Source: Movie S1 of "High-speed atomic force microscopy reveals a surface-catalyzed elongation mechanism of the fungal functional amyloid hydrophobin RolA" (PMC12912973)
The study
The authors use high-speed atomic force microscopy (HS-AFM) to watch, at the single-fibril level, how RolA, a class I hydrophobin from the fungus Aspergillus oryzae, forms amyloid-like fibrils called rodlets and how these assemble into films.

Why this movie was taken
It is the basic whole-field recording. Purified wild-type protein is imaged, with no cells. A small amount of rodlets, made at the surface of a droplet, was transferred to a hydrophobic silicon substrate, which was then imaged in 7.35 µM RolA monomer solution (10 mM sodium acetate, pH 5.0, room temperature). There is no fluorescent marker: the image is surface topography in a gold false-colour scale (brighter is presumably higher; no scale is given). Single panel, 2 × 2 µm scan, 500 × 250 pixels, 12.75 s per frame, printed clock 0 to 1823.25 s, played at 50×. Scale bar 591.2 nm. The image sits at different positions in the black canvas in the first and last frames, possibly from drift correction (not stated). The frames do not label individual structures.

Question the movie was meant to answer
What happens over time to rodlets already on the substrate, and to the surface around them, in RolA monomer solution?

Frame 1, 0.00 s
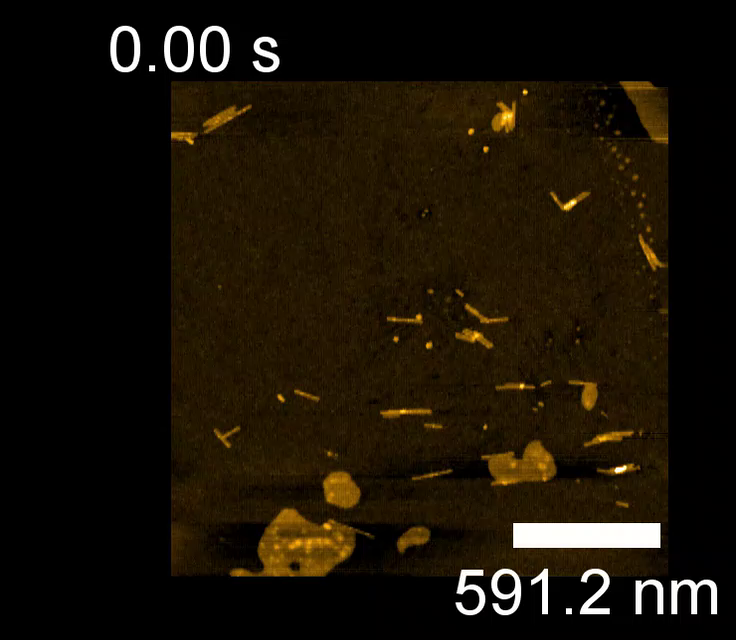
RolA is a small, secreted, amphipathic protein. Class I hydrophobins like it normally assemble where water meets air or a hydrophobic solid, and their amyloid-like rodlets pack into the water-repellent coats of aerial hyphae and spores. Here that process is reduced to purified protein: rodlets formed at a droplet surface lie on hydrophobic silicon, bathed in monomer that could extend them. The experiment can therefore ask whether rodlets grow from one or both ends, steadily or in bursts, whether new ones nucleate on the surface or beside old ones, and how they combine into a film.

At the start, the rodlets are sparse and mostly isolated. They are straight and stiff-looking, roughly 100–200 nm long, and a few lie side by side in small bundles or meet in V and T shapes; one frame cannot say whether those contacts are branches or chance encounters. Small particles may be short fragments or aggregates. The smooth, rounded patches show no resolved rodlets, so they are probably another RolA assembly or transferred film, though topography cannot identify them. Between these structures the surface looks featureless, which fits bare silicon but also a uniform monomer layer. Dark bands beside the tall patches probably come from image levelling, not missing protein.

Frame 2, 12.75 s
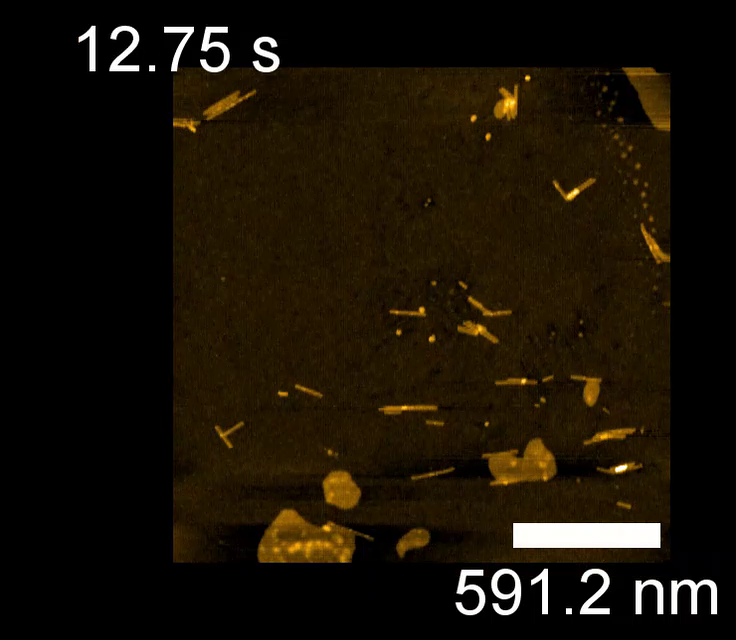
Some RolA rodlets have probably begun to elongate, while neighbours in the same monomer solution have not measurably changed. The clearest case is the long horizontal pair below the field's centre, whose free end extends by about 20–30 nm. A few others, including the obliquely lying bundle in the upper left corner and the single rodlet near the large patches, gain roughly 10–20 nm. With pixels 4–8 nm wide, the smallest gains need later frames to confirm them.

The rodlets keep their width and direction as they lengthen, which fits monomers adding to exposed ends and refolding onto the amyloid-like template. The unequal gains suggest that ends differ in readiness, or that growth comes in bursts; one interval cannot separate these. The rounded patches and most small particles are stable, and no new rodlet is clear on open substrate, so extension of existing ends is the change seen so far. The common displacement is scan drift.

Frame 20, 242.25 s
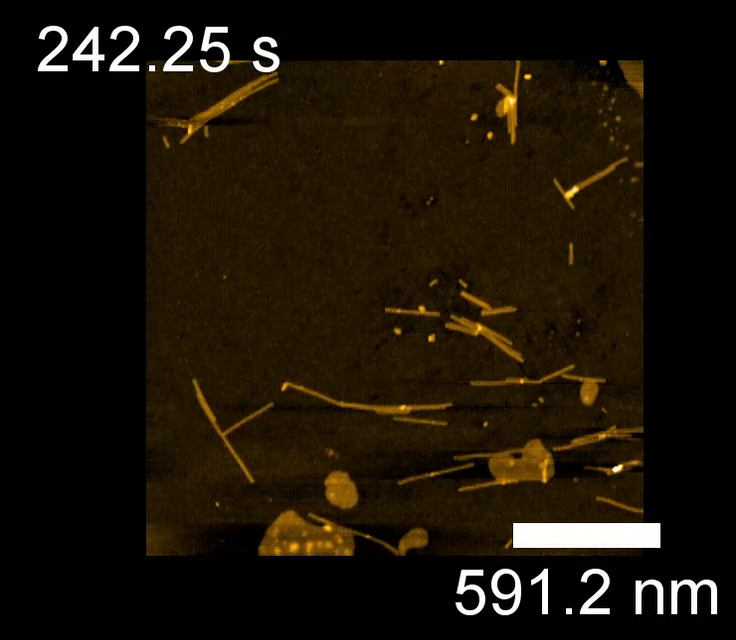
Monomer addition at rodlet ends, tentative before, is now clear. In about 230 s the stem of the lower-left T lengthens from roughly 100 to 470 nm, at both ends. Other rodlets are lopsided: the short one below the horizontal pair gains about 130 nm on one side and little on the other. Advancing ends average roughly 0.5–1 nm/s, while some fragments barely change. In the upper-right V, one arm pushes past the junction by 51 s and then stalls, as the other keeps growing. Ends exposed to the same monomer therefore differ, perhaps in structure or surface contact.

A new rodlet on open substrate below that V starts as a spot by about 153 s and extends at both ends to about 85 nm, from either surface nucleation or a landed seed. Short new rodlets also lie beside the upper-left bundle, and a taller rod spreads from a bright spot across the right-hand patch.

Growth brings neighbours together: an oblique rodlet and the horizontal pair meet by about 204 s, making one bent line. Topography cannot distinguish fusion from abutment, but some contacts clearly arise by encounter. The patch above the large one loses about a tenth of its area, at its margin. Its material is therefore less stable than the rodlets, although the scanning tip could also wear it.

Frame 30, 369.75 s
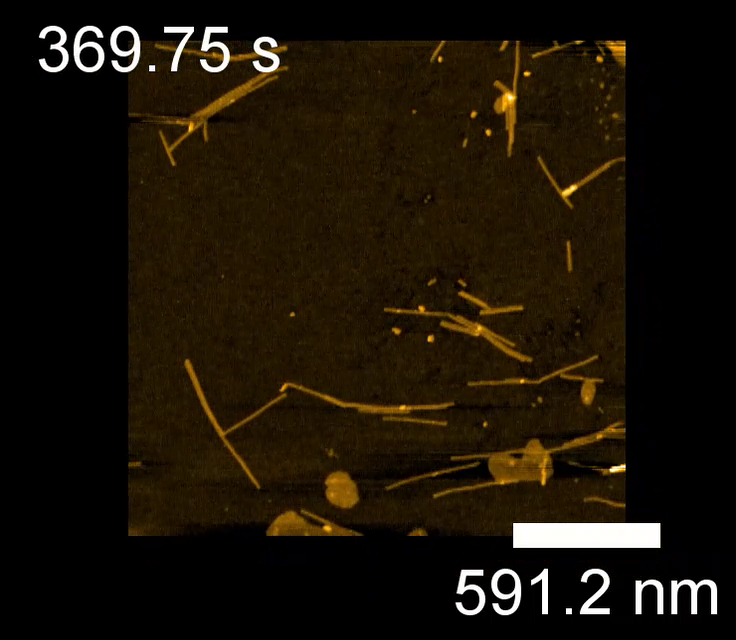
RolA ends that grow into other rodlets now stop, while free ends keep adding monomer, so assembly is starting to be limited by contact. The side arm of the lower-left T grows about 70 nm, reaches the hooked end of the bent rodlet by about 306 s and stays there. Contact probably blocks the template end or its path, although a coincidental pause is possible. In the centre, another rodlet closes its gap to the neighbouring cluster.

Contact does not explain every stall. In the upper-right V, the end just past the junction stays nearly still while the same rodlet's other end gains about 90 nm (0.7 nm/s). This suggests that the two ends differ, or that growth pauses one end at a time. The T's stem is also uneven, gaining about 80 nm above the junction and 30 nm below.

A second rodlet appears to extend along the upper stem to the junction, thickening it, so an existing rodlet may guide lateral bundling. Rodlets at the upper edge mostly drifted into view.

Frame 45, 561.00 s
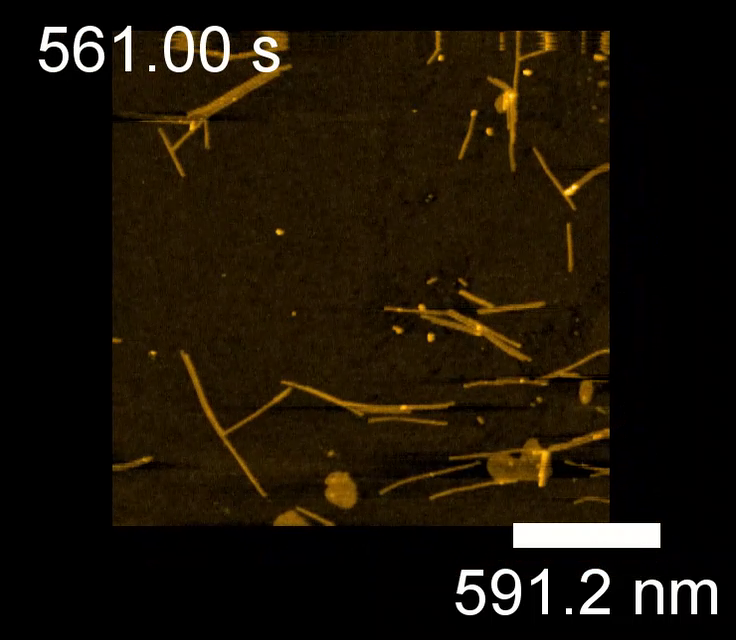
RolA rodlets are still extending by monomer addition, but many ends now average only 0.2–0.5 nm/s, and the tempo differs between ends. In the centre, one rodlet's free end advances by about 85 nm while its end touching a neighbour hardly moves. An adjacent oblique end creeps until 408 s, gains about 45 nm by 433.5 s (1.7 nm/s), then slows beside another rodlet. That fits a burst, although capture of a preformed fragment is possible.

The isolated rodlet below the upper-right V gains about 70 nm at its upper end and almost none at its lower, although both ends look free. Such asymmetry suggests structural polarity, or local surface pinning.

A roughly 40 nm fragment near the upper vertical rodlet grows at both ends to about 160 nm, so some tiny pieces are competent seeds. Its upper end reaches a bright particle by about 459 s and stops there, while its other end continues. By contrast, a particle that appears on open substrate by 408 s does not elongate.

At the lower-left T, the neighbour's tall hook vanishes by about 395 s and the side arm advances about 20 nm to that spot, consistent with physical blockage. From about 484 s a second strand thickens the arm from this meeting point back toward the T, by about 50 nm, so a rodlet's flank can guide growth.

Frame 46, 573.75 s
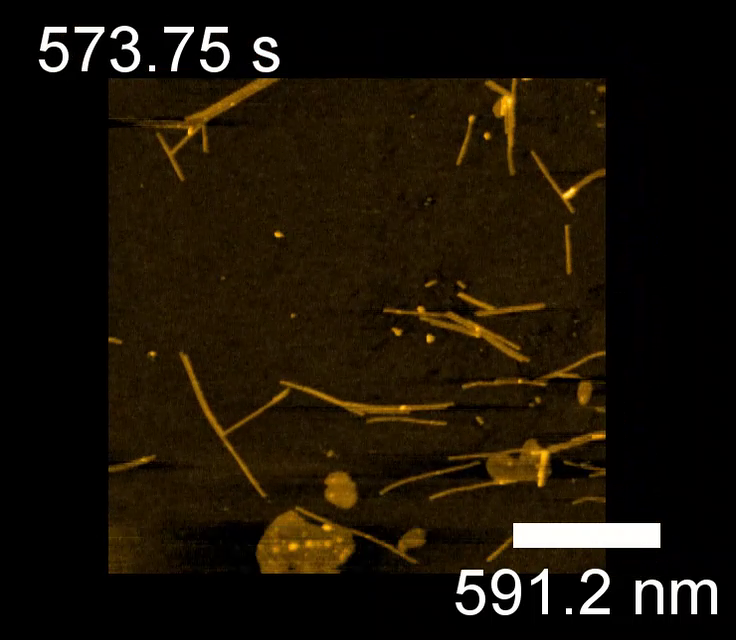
RolA assembly barely changes over these 12.75 s. At the recent average of 0.2–0.5 nm/s, an end would add only about 3–6 nm, roughly one pixel, so the apparent stillness does not mean that growth has stopped. The lower-left T, the central cluster and the rodlet below the upper-right V keep their lengths and contacts. None of the rodlets visible in both frames detaches, breaks or shortens, so the assemblies are stable on this timescale.

The scanned area has jumped by about 190 nm, so the large patch at the lower edge and the loss of rodlet ends at the top are not assembly or dissolution. The regained strip shows what one rodlet did while mostly out of view. It began short at the large patch's edge at 0 s and had reached a smaller patch by 242 s; it is now about 500 nm long and continues past that patch onto open substrate. Contact with a patch therefore did not stop this rodlet. The taller particles on the large patch are probably aggregates.

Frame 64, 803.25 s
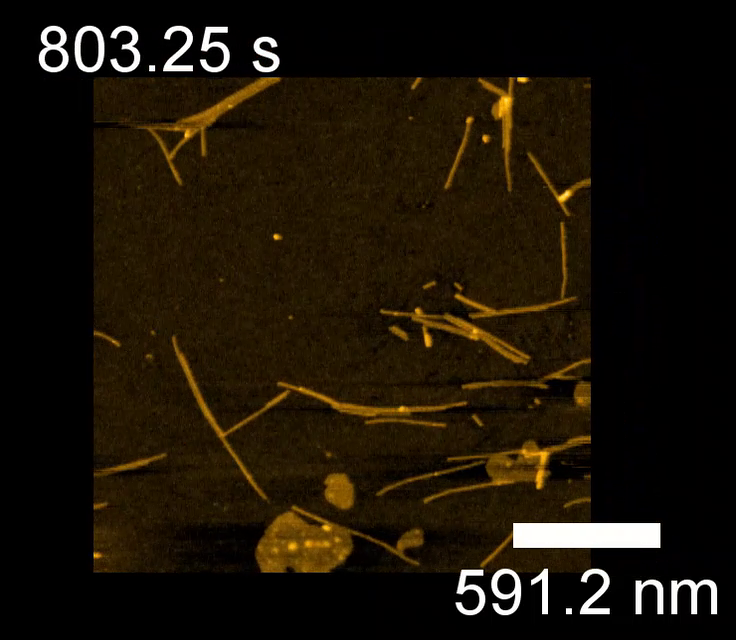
RolA rodlets are still adding monomer, and an end that looked inactive can resume. Below the upper-right V, the isolated rodlet's lower end stays still until about 650 s, advances roughly 35–40 nm by 688.5 s, and gains about 90 nm before meeting an obstacle; its upper end now adds only about 20 nm. This reversal weakens my earlier suggestion of fixed polarity and fits ends switching between paused and growing states, perhaps as misfolded tip subunits clear or surface contact changes.

The central cluster's right-pointing arm also varies, at about 1 nm/s from 612 to 688.5 s and then nearer 0.4 nm/s. It crosses the isolated rodlet's path, and that rodlet's lower end reaches it by about 765 s and nearly stops, again consistent with blockage. The T's lower end creeps toward a small particle lying just ahead of it. A shorter oblique rodlet extends alongside its neighbour to a similar endpoint, tightening the bundle.

Two particles below the cluster become stubby rods about 70–90 nm long, so they were probably seeds; the isolated bright particle remains inert. The patch above the large one loses a further 7% or so of its area while the large patch does not measurably shrink, so the loss is local.

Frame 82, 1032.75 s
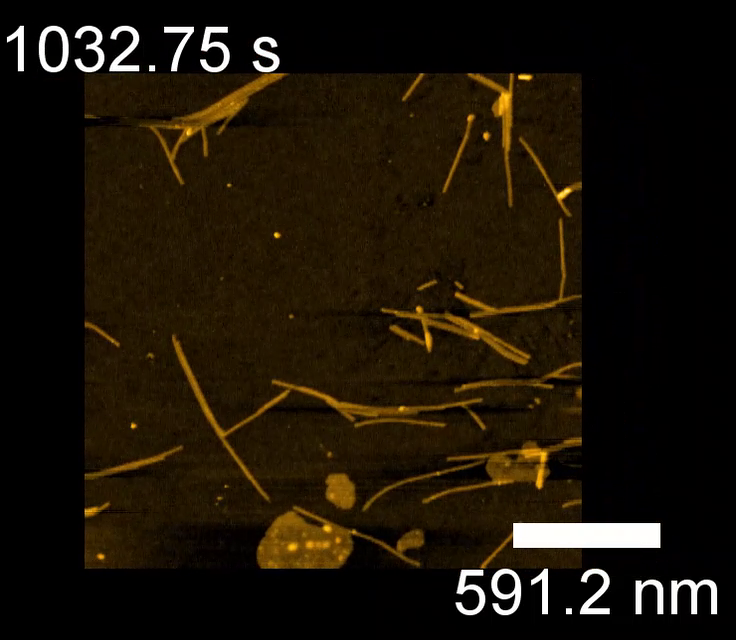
RolA growth is increasingly selective. Many ends still add monomer at roughly 0.3 nm/s, while others have stopped. The long curved rodlet gains about 80 nm and the upper vertical rodlet about 65–70 nm, and the V's upper arm, still since about 420 s, resumes and adds about 60 nm. The lower-left T's stem, however, stays still at both ends. Its lower end has reached the small particle in its path, which probably blocks it. Its upper end has nothing visible ahead, so its stall in the same solution points to an inactive tip or a local surface effect rather than exhausted monomer.

A short rod near the bent line doubles to about 120 nm and meets it by about 918 s. The bent line's tip continues past this contact, so contact can stop an arriving end without stopping the rodlet it meets. One stubby seed in the central cluster also nearly doubles, closing on its neighbour.

The upper-left bundle widens as a rodlet emerges along its flank, and the second strand on the T's side arm creeps further toward the stem, both consistent with side-guided growth or nucleation. At the bent line's junction, a spur of about 70 nm appears after 994.5 s. Either a burst or a splaying rodlet would explain it; splaying would suggest abutment rather than fusion.

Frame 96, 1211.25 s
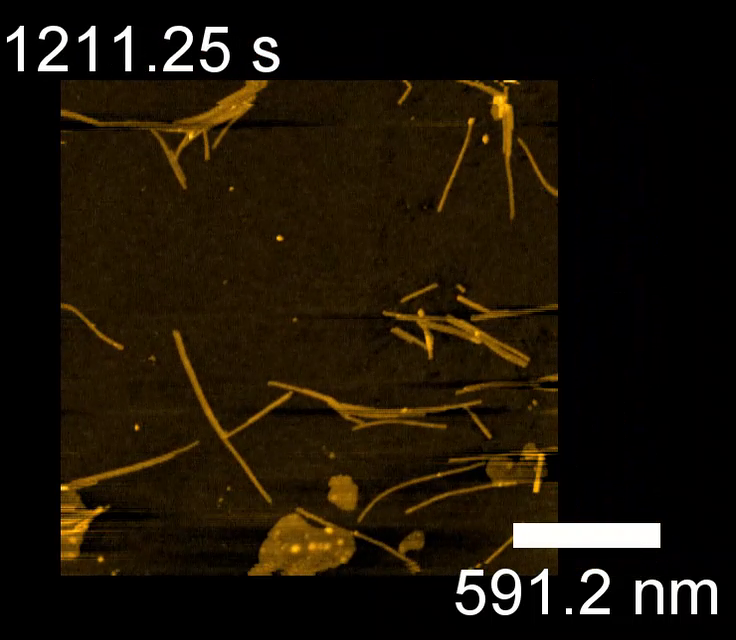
RolA ends that had stalled are adding monomer again, which points to reversible pausing rather than permanent inactivation. The lower-left rodlet's tip hardly moves until about 1122 s, then gains about 55 nm toward the T's stem, at roughly 1 nm/s between 1147.5 and 1185.75 s. The stem's upper end, stalled earlier, resumes over the same period and gains about 30 nm; its lower end stays still against its particle. The shared timing may be chance or a local change in conditions, but unresponsive neighbours argue against a uniform monomer effect.

Seed growth is one-sided: the upper short rod in the central cluster nearly doubles to about 160 nm, almost entirely at its cluster-facing end. The oblique rodlet near the upper vertical one gains about 60 nm at its lower end, while its upper end stays against a bright particle. The lower curved rodlet near the patches gains about 85 nm.

The bent line's spur reaches the curved strand below by about 1110 s and adds a contact there. Lateral growth goes on too: the second strand on the T's side arm advances about 75 nm, and the upper-left bundle gains a thicker strand and a longer side rodlet. A large patch entering at the left, and kinks near the upper edge, reflect scan displacement and distortion.

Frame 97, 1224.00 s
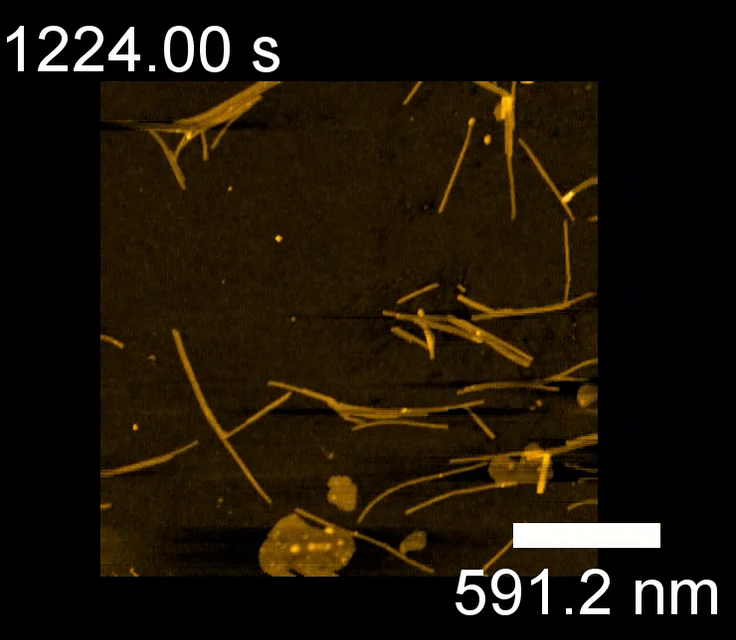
RolA rodlets barely extend over these 12.75 s, as expected if even active ends add only about 4–13 nm. The lower-left rodlet's tip, which had just grown toward the T's stem, hardly moves and still leaves a gap; both stem ends also hold position. One scan cannot tell a renewed pause from slow growth. The upper short rod in the central cluster gains about 15–20 nm at its cluster-facing end, continuing its one-sided growth, though this is only a few pixels.

The scan window has moved by about 160 nm, so the left patch has left the field rather than dissolved. The strip regained on the other side holds familiar contacts: the isolated rodlet still stands with its foot on the central cluster's long arm, where it arrived at about 765 s, and the upper-right V still has its tall point, present since the start. Both contacts persist unchanged, so an end that grows into a neighbour can stay there for minutes. The V's arm now looks straight, confirming that its bend at the edge was scan distortion.

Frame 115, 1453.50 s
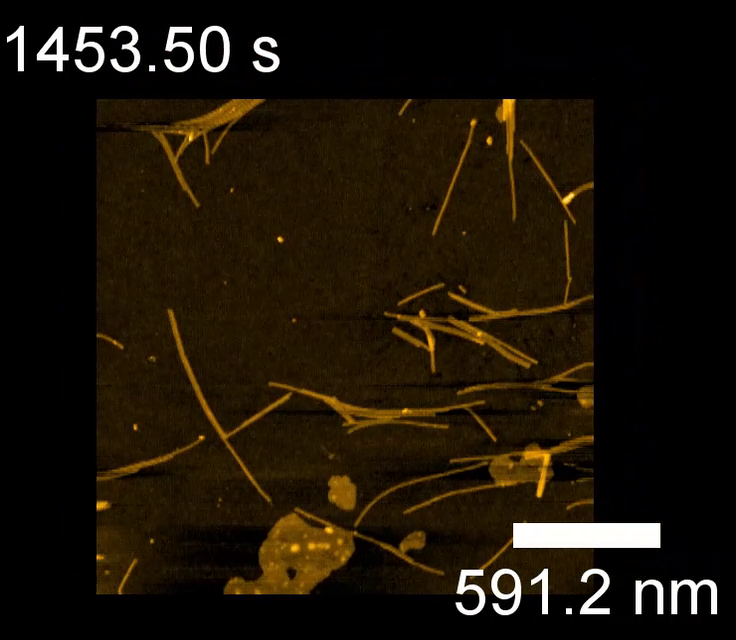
RolA rodlets are still adding monomer, and growth at individual ends is clearly intermittent. The T's upper stem end, still until about 1275 s, adds about 40 nm by 1300.5 s, then slows; its lower end stays still at its particle. The oblique rodlet near the upper vertical one gains about 90 nm, all at its lower end and mostly after 1377 s. These bursts are not synchronous, so they favour switching at each tip over a shared change in monomer supply.

The lower-left rodlet gains about 20 nm, then stops short of the stem. A taller spot sits at its tip from 1377 s; a bound particle may cap it, though it could have settled on an already paused end.

In the central cluster, the downward arm gains about 50 nm, and a neighbouring end grows past an inert stub without visibly incorporating it. The second strand on the T's side arm lengthens by about 25 nm, so lateral growth goes on while many tips rest. The large patch's lower lobe was exposed by scan displacement; its previously visible edges remain stable, but the patch above it loses a few more percent of its area.

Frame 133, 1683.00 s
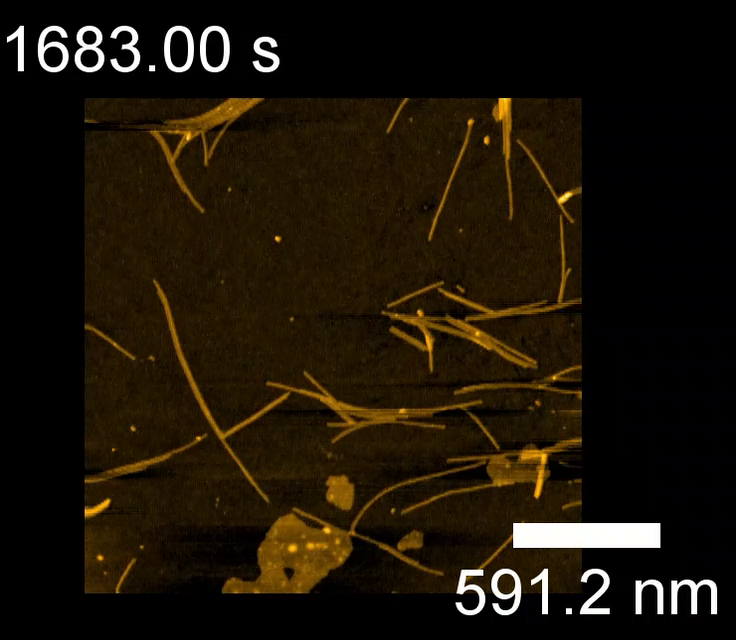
RolA rodlets are still adding monomer late in the recording, and contact can block, redirect or fail to stop them. At the bent line, a new arm emerges opposite the spur by about 1490 s and reaches roughly 150 nm. Arm and spur are collinear, so they are probably one rodlet crossing the line; that weakens my splaying explanation. A similar short spur grows out at the isolated rodlet's kink as a strand thickens its lower segment, probably one new rodlet along that flank. The long curved rodlet reaches the rodlet at the large patch's edge by about 1580 s and stops.

In the central cluster, one end gains about 150 nm alongside a longer rodlet, slowing after about 1570 s as it nears the isolated rodlet's foot. On the T's side arm, the second strand has now grown almost the whole way back to the stem. Following a neighbour's flank this way would produce the parallel packing a film needs. The upper short rod closes most of its gap to the cluster.

The T's upper stem end adds about 125 nm while its lower end stays at its particle. The lower-left tip now protrudes about 20 nm beyond its taller spot, so that particle is not a permanent cap. Patch edges hardly change.

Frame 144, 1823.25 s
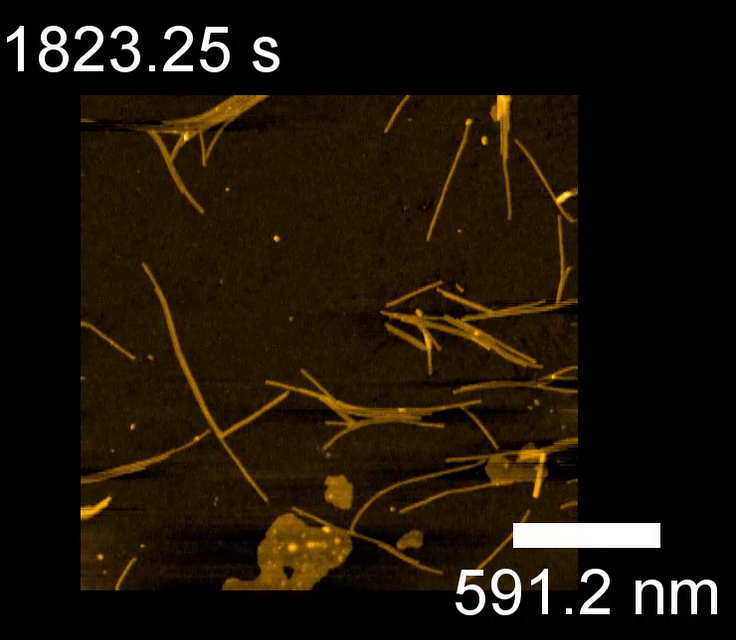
RolA tips are still adding monomer at the end of the recording, so available monomer still supports growth after 30 minutes. The T's upper stem end barely moves until about 1734 s, then adds roughly 70 nm (about 0.8 nm/s): another burst. Its lower end remains still at the small particle in its path, so this long asymmetry need not be built into the rodlet. The lower-left tip, which had stopped short of the stem, advances to within about 10–15 nm of it, so the particle near its tip accompanied a pause, not a lasting block. The curved strand below the bent line's junction gains about 40 nm, and the central bundle's lower-right end about 25 nm.

Many other tips, including those of the oblique rodlet near the upper vertical one and the curved rodlets near the patches, do not measurably advance. The patches hardly change now, although the one above the large patch has lost about a quarter of its area since the start. Over the movie, existing rodlets and seeds do most of the growing, intermittently at individual ends, and their encounters and side-by-side growth build a sparse network. These are plausible first steps toward a film, but much of the surface still shows no rodlets.

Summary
RolA is a secreted amphipathic protein whose amyloid-like rodlets probably grow when monomers bind and refold at exposed ends. At 0 s, short, stiff rodlets lie sparsely on hydrophobic silicon. By 242.25 s many have lengthened severalfold, with advancing ends averaging 0.5–1 nm/s. Later averages fall to about 0.2–0.5 nm/s, but hide stops and bursts above 1 nm/s. The lower-left T's stem grows from about 100 nm to nearly 1.1 µm by 1823.25 s; after about 830 s nearly all the gain is at its upper end. Some tiny particles act as seeds, while others stay inert.

From about 204 s, growing rodlets meet neighbours. Some ends stop there, others grow along a flank, and one rodlet probably crosses another by 1683 s. Second strands thicken the T's stem by about 300 s and its side arm from 484 s onward; the upper-left bundle widens. The result is a sparse network with local bundles. The large smooth patch is stable, but the one above it loses about a quarter of its area.

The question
The movie partly answers it. Existing rodlets clearly elongate in monomer solution, sometimes at both ends, often unequally and intermittently (0 versus 369.75 s; the T's stem at 803.25, 1224 and 1823.25 s). They persist, make contacts and gain side-by-side neighbours. New rodlets appear occasionally, as below the upper-right V from about 153 s, but a landed seed cannot be excluded.

Much surface still lacks rodlets at 1823.25 s, so no continuous rodlet film forms. Topography alone cannot show monomer addition directly, a uniform monomer layer, or fusion versus abutment. Drift and the 12.75 s scan interval limit the smallest events.

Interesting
1. The T's upper stem end gains about 320 nm after 803.25 s while its lower end stays still. A small particle that landed near 128 s lies exactly where the lower end stopped, and another rodlet's end stops at a bright particle at 459 s. Blockage may therefore mimic polarity, although the T's lower end had already paused short of its particle from about 434 to 700 s. Confidence: high for asymmetry and position, moderate for blockage. Test: filtered monomer and faster HS-AFM, scoring pauses of unobstructed ends.

2. The patch above the large one narrows from about 140 to 110 nm and loses about 27% of its area, while the large patch changes by under 2% from 573.75 s. RolA at air–water interfaces first forms an amorphous film, which then rearranges into rodlets (PMC13139150), so the patches could be such film, releasing protein or worn by the tip. Confidence: high for shrinkage, low for identity and cause. Test: area measurements with and without monomer, at different forces and scan rates.

3. On the T's side arm, a second strand starts where the arm met its neighbour and grows back about 250 nm toward the stem in roughly 20 minutes (about 0.2 nm/s), while the open area left of centre stays nearly empty. Flanks may promote nucleation or capture seeds, helping to build film. Confidence: high for flank growth, low for mechanism. Test: compare event rates per flank length and open area across seed densities, using filtered monomer.

